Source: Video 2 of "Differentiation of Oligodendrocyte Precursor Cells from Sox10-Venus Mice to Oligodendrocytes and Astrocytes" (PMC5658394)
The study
The authors use transgenic mice that express the fluorescent protein Venus under the Sox10 promoter. Sox10 is expressed in oligodendrocyte precursor cells and oligodendrocytes of the central nervous system. Venus-positive cells are sorted by flow cytometry from postnatal day 0-2 brains and cultured.

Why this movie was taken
To follow living sorted cells over time. After 1 day in Proliferation medium, cells were switched to serum-free differentiation medium and filmed. Green is Venus, which shows cell bodies and processes; there is no other marker. Single panel, 10x objective, Z-stacks collected every 20 min. The printed clock (h:min:s) runs from 0 to about 50 h. Scale bar 50 µm.

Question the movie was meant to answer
How do individual Venus-positive cells behave, in shape, position and number, after the change of medium?

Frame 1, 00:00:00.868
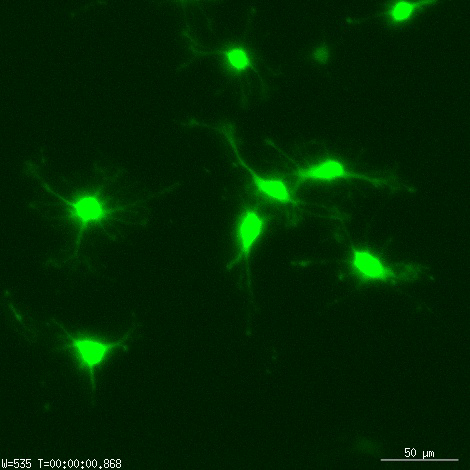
These are oligodendrocyte-lineage cells sorted from newborn mouse brain, each reporting Sox10 promoter activity by filling itself with Venus. Because Sox10 stays on from precursor to mature oligodendrocyte, Venus marks lineage but not stage; stage has to be judged from shape and behaviour. In other work, oligodendrocyte precursors (OPCs) are motile and divide in response to mitogens such as PDGF. When mitogens are withdrawn, many leave the cell cycle and build branched arbors, which in the brain would contact and wrap axons. No axons are evident here, though unlabelled cells would be invisible. The switch to serum-free differentiation medium probes which course each cell takes: migrating, dividing, branching or dying.

At the start, eight bright cells are sparsely spread, and most look like OPCs. Several in the central group are polarised, with an elongated soma and one or two main processes. One sends out a process of roughly 50 µm that widens and forks like a growth cone, a shape suited to exploration and migration, though movement cannot be judged yet. The cell at far left instead radiates many fine processes around a round soma, so it is probably less polarised or further along in differentiation. Neighbouring central cells already have overlapping processes, which may allow contact. No cell is visibly dividing.

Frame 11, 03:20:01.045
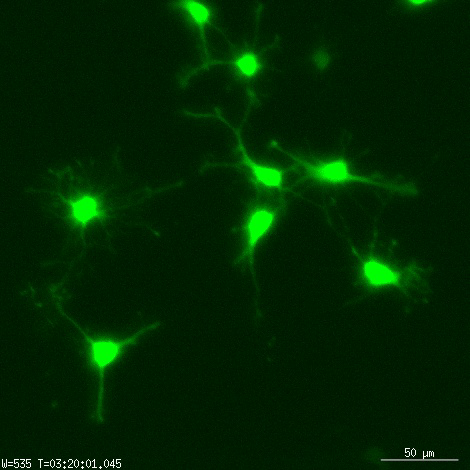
Over the first 3 h 20 min most of these cells spend more effort remodelling their processes than moving. The lower-left cell lengthens its three stubby processes by roughly 15-20 µm, and one now reaches the territory of the radiating cell above it. The central cell splits its long leading process at the bend and sends a branch toward a process of the upper cell, while its soma advances roughly 14 µm the same way relative to its neighbours. The lower-right cell withdraws one process and extends others toward its neighbours. Probably actin drives the probing tips, and microtubules entering some of them decide which persist; neither is labelled.

Motility differs between cells: apart from the central cell, the resident somata shift by less than 10 µm, while one cell migrates into the field at the top, trailing long processes, and another largely leaves. The changed membership is therefore migration, since no cell divides or dies. Processes meet without obvious repulsion, but Venus cannot show adhesion or signalling. Committed differentiation is not yet evident, as precursors also extend and retract processes.

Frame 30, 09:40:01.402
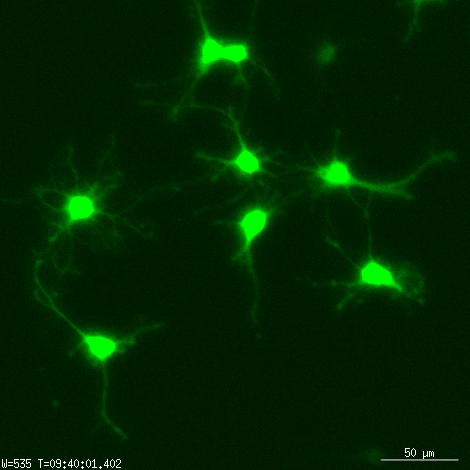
Two OPC-like cells at the top migrate until their somata abut, while most of their neighbours stay nearly in place and remodel. The cell that entered from the top travels about 27 µm (roughly 4 µm/h), covering most of it in the first half of the interval, and the other shifts about 10 µm toward it. The resulting doublet is therefore an encounter, not a division or a demonstrated fusion. Adhesion or traction along their overlapping processes could have drawn them together, but chance is also possible.

The central cell advances about 16 µm in the direction of its leading process, withdraws the branch that reached the upper cell and grows short processes around its soma. Its right-hand neighbour loses the process facing it and builds a branch of about 30 µm on the opposite side, so growth is selective, with some processes kept and others reabsorbed. The radiating cell keeps its many-branched arbor without migrating, consistent with, but not proof of, a later stage. No division or death is visible.

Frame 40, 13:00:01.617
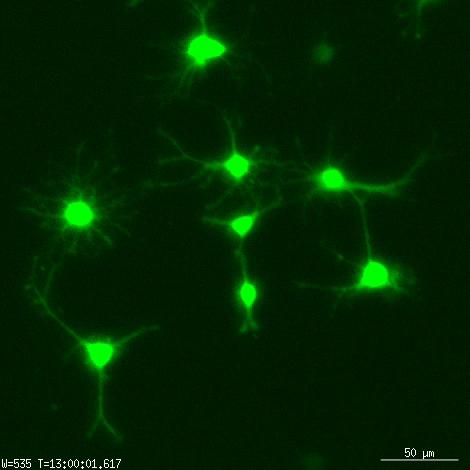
An OPC in the centre divides, showing that this cell can still complete mitosis more than 10 h after the medium change. Still polarised at 10:20, it rounds up by 10:40, withdrawing most processes as its soma shifts about 17 µm along its long process, of which a distal remnant stays visible. It elongates and begins to pinch at 11:00, and by 11:20 two smaller daughters lie about 40 µm apart on that line. They then separate little further, while extending their own processes. Actomyosin tension probably drives the rounding and cleavage, but Venus shows neither chromosomes nor spindle. The cell may already have been committed to divide at the medium change, since cultured rat OPCs given PDGF cycle in about 22-28 h on average (PMC1481529), but residual or cell-derived mitogens could also have sustained it. The strand between the daughters may be a cytokinetic bridge or overlapping processes, and their fates remain open.

The neighbouring central cell builds a branched process of about 55 µm, and the lower-left cell forks its lower process. The top pair compacts until the somata can't be told apart: they probably overlap, and fusion isn't shown.

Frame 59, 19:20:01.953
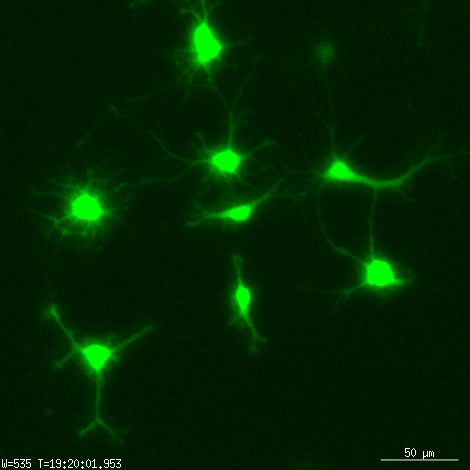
The two daughters of the recent division settle into separate, bipolar OPC-like shapes while the strand between them wanes. It thins around 15:40-16:00, thickens again by 17:00, then fades from about 17:40 until it can't be detected at 19:20, leaving the lower daughter with a blunt-tipped process pointing at its sister. This fits withdrawal of overlapping processes, or late abscission, but a strand too thin to see could remain. The somata sit about 55 µm apart, so they drift slowly rather than migrate. By 16:00 the upper daughter stretches along a thick process toward its right-hand neighbour, then partly withdraws it and swings to a new axis. It is probably still exploring, with no sign of a mature arbor.

Older cells keep trading processes. The lower-left cell holds its reach to the radiating cell until about 16:00, then pulls it back by roughly 30 µm behind a swollen tip, suggesting the contact was not stable. The lower-right cell, by contrast, grows a second, curved process to its upper neighbour. That neighbour sends a thin process away from the group, which by about 18:00 reaches a dim, rounded body, perhaps a weakly expressing or out-of-focus cell. The central cell extends toward the top pair. No new division or death is visible.

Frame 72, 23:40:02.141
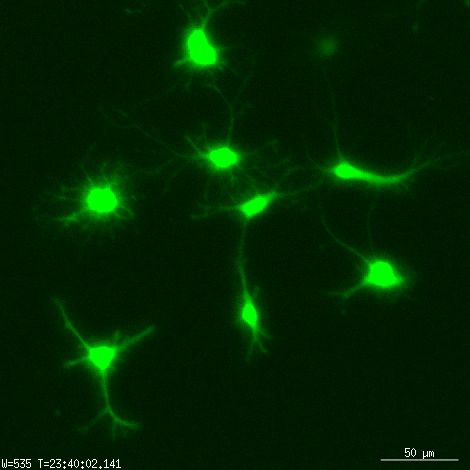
The two sister cells re-establish a visible link while their bodies move apart. A faint strand is back by 19:40 and is clear by 20:20, as the lower daughter's blunt process advances and the upper soma becomes triangular on the facing side, suggesting that it grows a process in return or is pulled. The strand fades almost to invisibility around 22:40-23:20, then brightens again by 23:40, as soma separation increases from about 55 to 70 µm, with each daughter shifting roughly 10 µm. Renewed process overlap is a simple explanation, but because the strand was undetectable only briefly, a continuous thin process or cytokinetic bridge remains possible.

The upper daughter moves toward its right-hand neighbour, into whose territory its process now reaches. The radiating cell also creeps roughly 10 µm toward the central cells, so its branched form does not mean it is immobile. Further right, the straighter of the two links between neighbours thins markedly after about 21:20, probably by partial withdrawal, while the curved one persists. No new division or death is visible.

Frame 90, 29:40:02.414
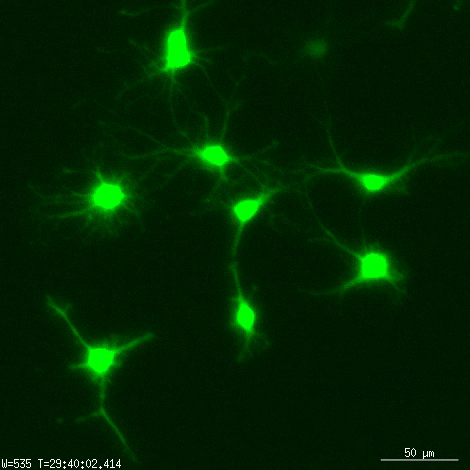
The right-hand OPC-like cell moves its soma through its own arbor instead of dragging the whole cell. The soma travels about 20 µm into the thick process on its far side, more than half of that between 25:40 and 27:40, then stalls. Processes remain on both sides, so the cell becomes bipolar around a central soma. Microtubule motors and actomyosin probably move the nucleus and surrounding cytoplasm, but neither is labelled.

The central cell and the top pair multiply thin branches into each other's territory. This fits early differentiation, though Venus cannot confirm stage. The lower-left cell lengthens one arm of its forked process by roughly 17 µm, mostly after 26:40, while the other arm stays short.

The upper daughter withdraws its left process but hardly moves relative to its sister and other neighbours. Its distance from the right-hand soma nevertheless grows from about 60 to 84 µm, mainly because that soma translocates away. The sisters remain about 70 µm apart, and their strand becomes kinked and thin midway, favouring two meeting processes over one cytokinetic bridge. No division or death is visible.

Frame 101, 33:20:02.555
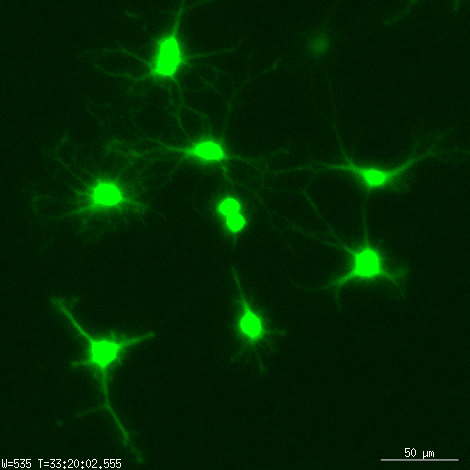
The upper daughter of the first division appears to divide again, about 22 h after its own birth. It still has processes at 32:40, when its soma has only tapered toward its sister. By 33:20 it has lost nearly all its processes, and two smooth, similar-sized bodies about 11 µm apart have replaced it. Apoptotic fragmentation is the alternative, but the even split and strong Venus favour late cytokinesis; respreading would confirm it. Pre-commitment before the medium change may explain the first division but not this one, since a whole further cycle followed; residual or cell-derived mitogens may sustain it.

The sister link breaks as the dividing cell pulls in its half, while the lower sister keeps its own process, supporting two meeting processes. That sister has not divided, so the pair has diverged in timing, if not fate.

Elsewhere, the radiating cell and top pair grow longer, curling branches, consistent with differentiation, and the straight link between the right-hand neighbours strengthens again.

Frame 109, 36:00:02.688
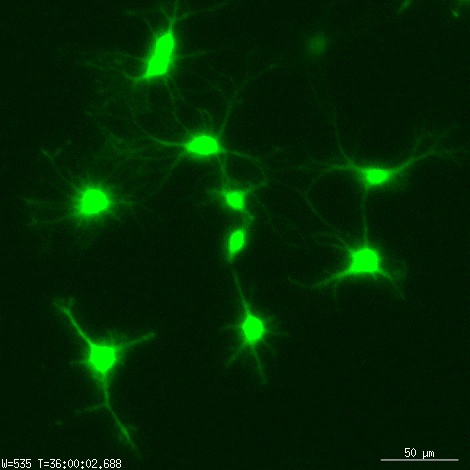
The two bodies respread as living cells, which confirms a second division and makes apoptosis very unlikely. Recovery is fast: within 20 min the upper newborn cell is growing processes, probably as its interphase actin and microtubule networks reassemble. It sends one branch out by roughly 25 µm toward the right-hand neighbours, then has largely withdrawn it by 35:40, while a strand links it to the central cell. The lower newborn stays a compact spindle. Its tail points at the process retained by its mother's sister and ends about 5 µm short, so contact is not shown. The newborn somata separate from about 11 to 27 µm, and the lower one grows a hooked process back toward its twin. Their different shapes suggest separate exploratory behaviour, not yet different fates.

The radiating cell drifts about 10 µm away from the central cells, reversing its earlier approach while keeping its many fine processes, though several curling ones are rearranged. The top pair stretches along its long axis, perhaps as overlapping somata slide. No cell visibly dies.

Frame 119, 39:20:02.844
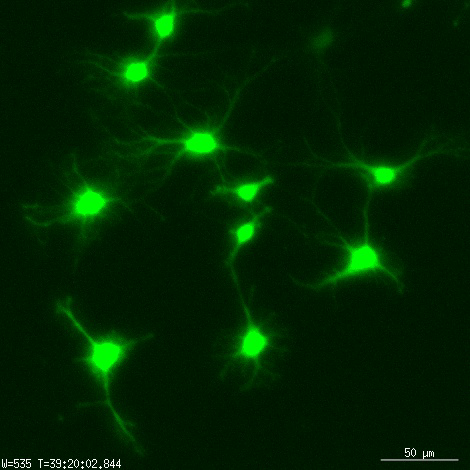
The top pair comes apart, which strongly supports two overlapping OPC-like cells rather than a fusion. Two abutting somata are resolved by 36:40, about 20 µm apart, and they separate fairly steadily, at roughly 5-6 µm/h, to about 35 µm. A third division is unlikely, because both keep their outer processes and only two cells emerge. A strand still joins them, so they are probably crawling apart along overlapping processes.

The newborn twins polarise separately. The upper one broadens into a bipolar cell, pushing a thick-tipped process toward the right-hand neighbours as its soma follows by about 9 µm. The lower one swings its hooked process past its twin by 38:20, and its tail later appears continuous with the process of its mother's sister. That older cell meanwhile shifts about 10 µm away and trades its long rear process for shorter branches. Process meetings therefore do not hold somata in place here. No death is visible.

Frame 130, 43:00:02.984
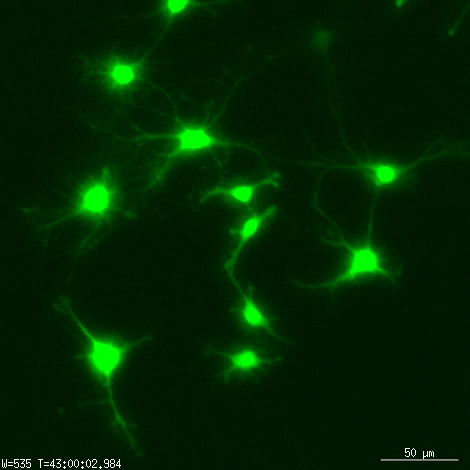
The lower sister from the first division now divides, about 31 h after its birth and 9 h after its sister, so one OPC-like founder has produced four granddaughters. Their divergence was therefore in cycle timing, not in ability to proliferate. Both intervals lie near the mean cycle of about 22-28 h reported for cultured rat OPCs given PDGF (PMC1481529). The cell shortens its processes from about 40:00, and its loss of the long rear process may have been an early step. It is nearly round by 41:40 and fully round at 42:00, and by 42:20 two daughters with processes lie about 18 µm apart, separating to about 30 µm by 43:00. Its strand to the newborn twin above fades during rounding, then a daughter's process meets that twin's tail again. Neighbours under the same medium have not visibly divided, so cell-intrinsic differences probably contribute to who keeps cycling, although local signals could also do so.

The top pair crawls on, faster until about 41:20, to at least 56 µm apart as one soma begins to leave the field, its strand thinning without breaking. The upper newborn twin lengthens its rear process, becoming more bipolar. The right-hand neighbours keep their links. No death is visible.

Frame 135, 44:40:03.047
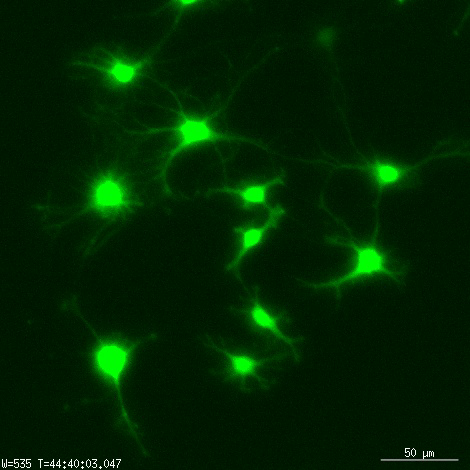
The newest daughters finish their post-division respreading and start behaving differently. Their separation, rapid just after birth, slows to about 3 µm in 100 min, reaching about 33 µm. The upper one stays bipolar and forks its lower process, while the lower one lengthens several branches around its soma. These early shapes don't yet define fates.

The older newborn twins move about 6 µm further apart yet keep meeting by processes. The lower twin's process thickens and branches by 44:00, when the upper twin has a short process reaching it. On its other side, the link to the newest daughter thins from 44:20 although the two somata come closer, so withdrawal explains this better than stretching.

The central cell extends a curved process toward the upper twin's rear process, and the left member of the top pair builds longer branches facing away from its partner. The lower-left cell rounds its soma as its upper process thins, perhaps an early step toward division, but retained processes keep this uncertain. No new division or death is visible.

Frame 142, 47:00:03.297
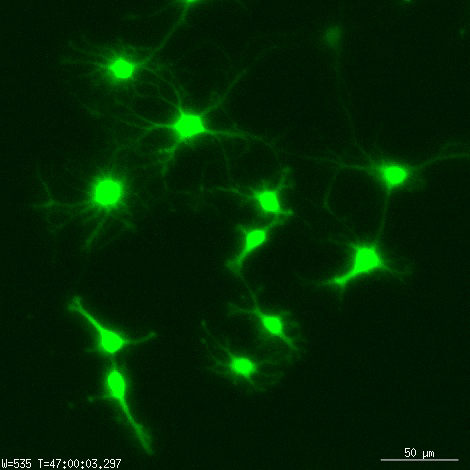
The lower-left cell completes the division that its rounding hinted at, so proliferation is not confined to the first dividing lineage. This weakens my argument that cell-intrinsic differences set that lineage apart. By 45:00 the cell is swollen and elongated and its processes have thinned almost to invisibility, but their distal tips stay in place. By 45:20 it has cleaved into two abutting bodies. By 46:00 the daughters have regrown thick processes along the mother's old paths, the upper inheriting two and the lower one. Probably thin, still-attached remnants refill with cytoplasm and give each daughter ready-made polarity. Their somata separate from about 14 to 27 µm.

The upper newborn twin moves about 10 µm, mostly from 45:20 to 46:00, toward where its process meets its twin's. The uppermost of the newest daughters drifts about 4 µm further from the lower twin, yet their link brightens, suggesting process regrowth. One member of the former top pair crawls out of the field by about 46:40, and the process linking it to its partner stays visible. The central cell replaces its smooth curved process with finer branches, consistent with continuing arborisation. No death is visible.

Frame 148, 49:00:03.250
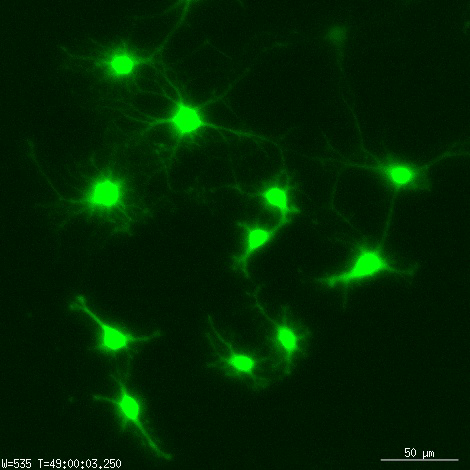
The newest daughters turn from division to migration, and the lower-left pair shows it most clearly. Their somata separate from about 27 to 45 µm, almost entirely because the lower cell travels about 16 µm along its trailing-to-leading axis, with more than half of that between 47:40 and 48:20. It keeps its long leading process, and the thick link to its sister gives way to fine, faint branches. Traction at the leading process with actomyosin-driven soma movement is the likely mechanism, but neither is labelled.

In the first lineage, the uppermost newest daughter moves about 13 µm, yet stays about 33 µm from its sister, so it passes around her rather than away. Its link to the lower twin breaks by 47:20, nearly re-forms at 48:20, then opens again; the brightening I noted was therefore not lasting contact.

The lower-right cell polarises toward the first lineage: cytoplasm fills the base of the process on that side, so its compact body stretches into a wedge about 30 µm long. The radiating cell withdraws its lower processes while extending one on its far side by about 15 µm, so its arbor is still plastic. No division or death is visible.

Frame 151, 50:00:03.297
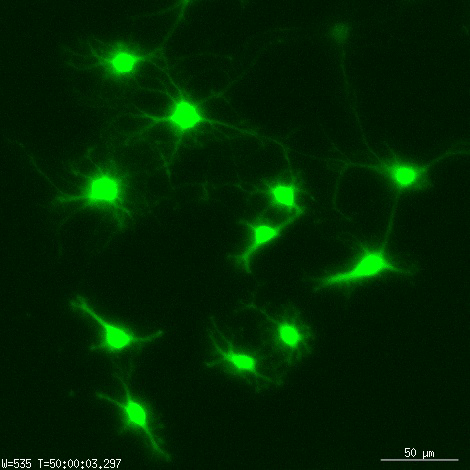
The lower-left daughters are still parting in the last hour, and the lower one moves by pulling its soma into its leading process. The soma advances about 6 µm while the process tip stays nearly in place, so the process shortens from about 42 to 35 µm, which fits soma translocation along an anchored process. The pair reaches about 50 µm apart.

The older twins drift only about 3 µm relative to their neighbours, keeping their spacing and link. The uppermost newest daughter becomes less bipolar, replacing its lower process with short branches all around its soma, while its process toward the lower twin swings aside and widens the gap. The radiating cell extends its far-side process by about 10 µm. The lower-right cell keeps its wedge shape and thick process, and its upper neighbour is still linked to the dim body by a thin process, so some reaches last while others are traded within hours.

No new division or death is visible. Over 50 h, four divisions in two lineages added cells while others elaborated arbors without dividing, so the medium change did not synchronise these cells. The arbors suggest differentiation, but Venus alone cannot prove maturation.

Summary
These oligodendrocyte-lineage cells respond to differentiation medium individually: some keep dividing while neighbours elaborate arbors. In the first 10 h they mainly extend, branch and withdraw processes, and a few migrate. One OPC-like founder rounds up, withdraws most of its processes and divides at 10:40-11:20. Its daughters polarise, explore and divide again at about 33:20 and 42:20, giving four granddaughters that respread quickly. The lower-left cell, after 45 h of remodelling, divides at 45:00-45:20, and its daughters part to about 50 µm.

Meanwhile the central and radiating cells keep many-branched arbors that stay plastic, consistent with early differentiation. Somata often move into existing processes, as the right-hand cell's does at 25:40-27:40, and the lower-right cell polarises late, at about 47:00. Actin, microtubules and motors probably drive these movements, but none is labelled. Two top cells meet by 9:40, overlap, and separate from 36:40, after which one crawls out of the field. Sox10-driven Venus persists through division and branching, so it reports lineage rather than stage.

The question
The movie answers this clearly for behaviour in this field, but only partly for differentiation. Shape changes continuously: the founder's progeny go from process-bearing to rounded at 33:20 and respread by 44:40, while the central cell is polarised at 0:00 and multipolar by 19:20. Position changes modestly for most cells, by slow drift, soma translocation and occasional migration. Bright cells in the field rise from eight at 0:00 to eleven at 50:00: four divisions add four, one cell migrates in and two migrate out. No death was visible. Without stage markers, a comparison medium or more fields, the movie can't show maturation or what the medium change caused.

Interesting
First, sister cells divided about 22 and 31 h after birth, in differentiation medium. These intervals are near the mean cycle of about 22-28 h reported for cultured rat OPCs given PDGF, where sisters' cycle times were positively correlated (PMC1481529). Proliferative capacity may therefore persist, while cycle length varies with inherited regulators or local mitogens. The timing is secure; the cause is not. FUCCI imaging, PDGF-receptor blockade and many tracked lineages would test it.

Second, the lower-left daughters regrew processes along their mother's paths, whose tips remained through division (44:40 versus 50:00). Inherited remnants could give daughters immediate polarity. I'm fairly confident of the reuse, less so of continuity through mitosis. Membrane and microtubule labels at higher resolution, or laser-cutting remnants before division, would test it.

Third, some process meetings last while others are brief. The straight link between the right-hand neighbours is seen at 19:20, 33:20, 44:40 and 50:00, despite nearly fading around 25:00. The right-hand cell's thin process to a dim body is also visible from about 18:00 to 50:00. Selective adhesion or communication is possible, but so is chance overlap, and the dim body's identity is unknown, so confidence is low. Two-colour mixed cultures, junction staining, dye transfer and calcium imaging could distinguish these.

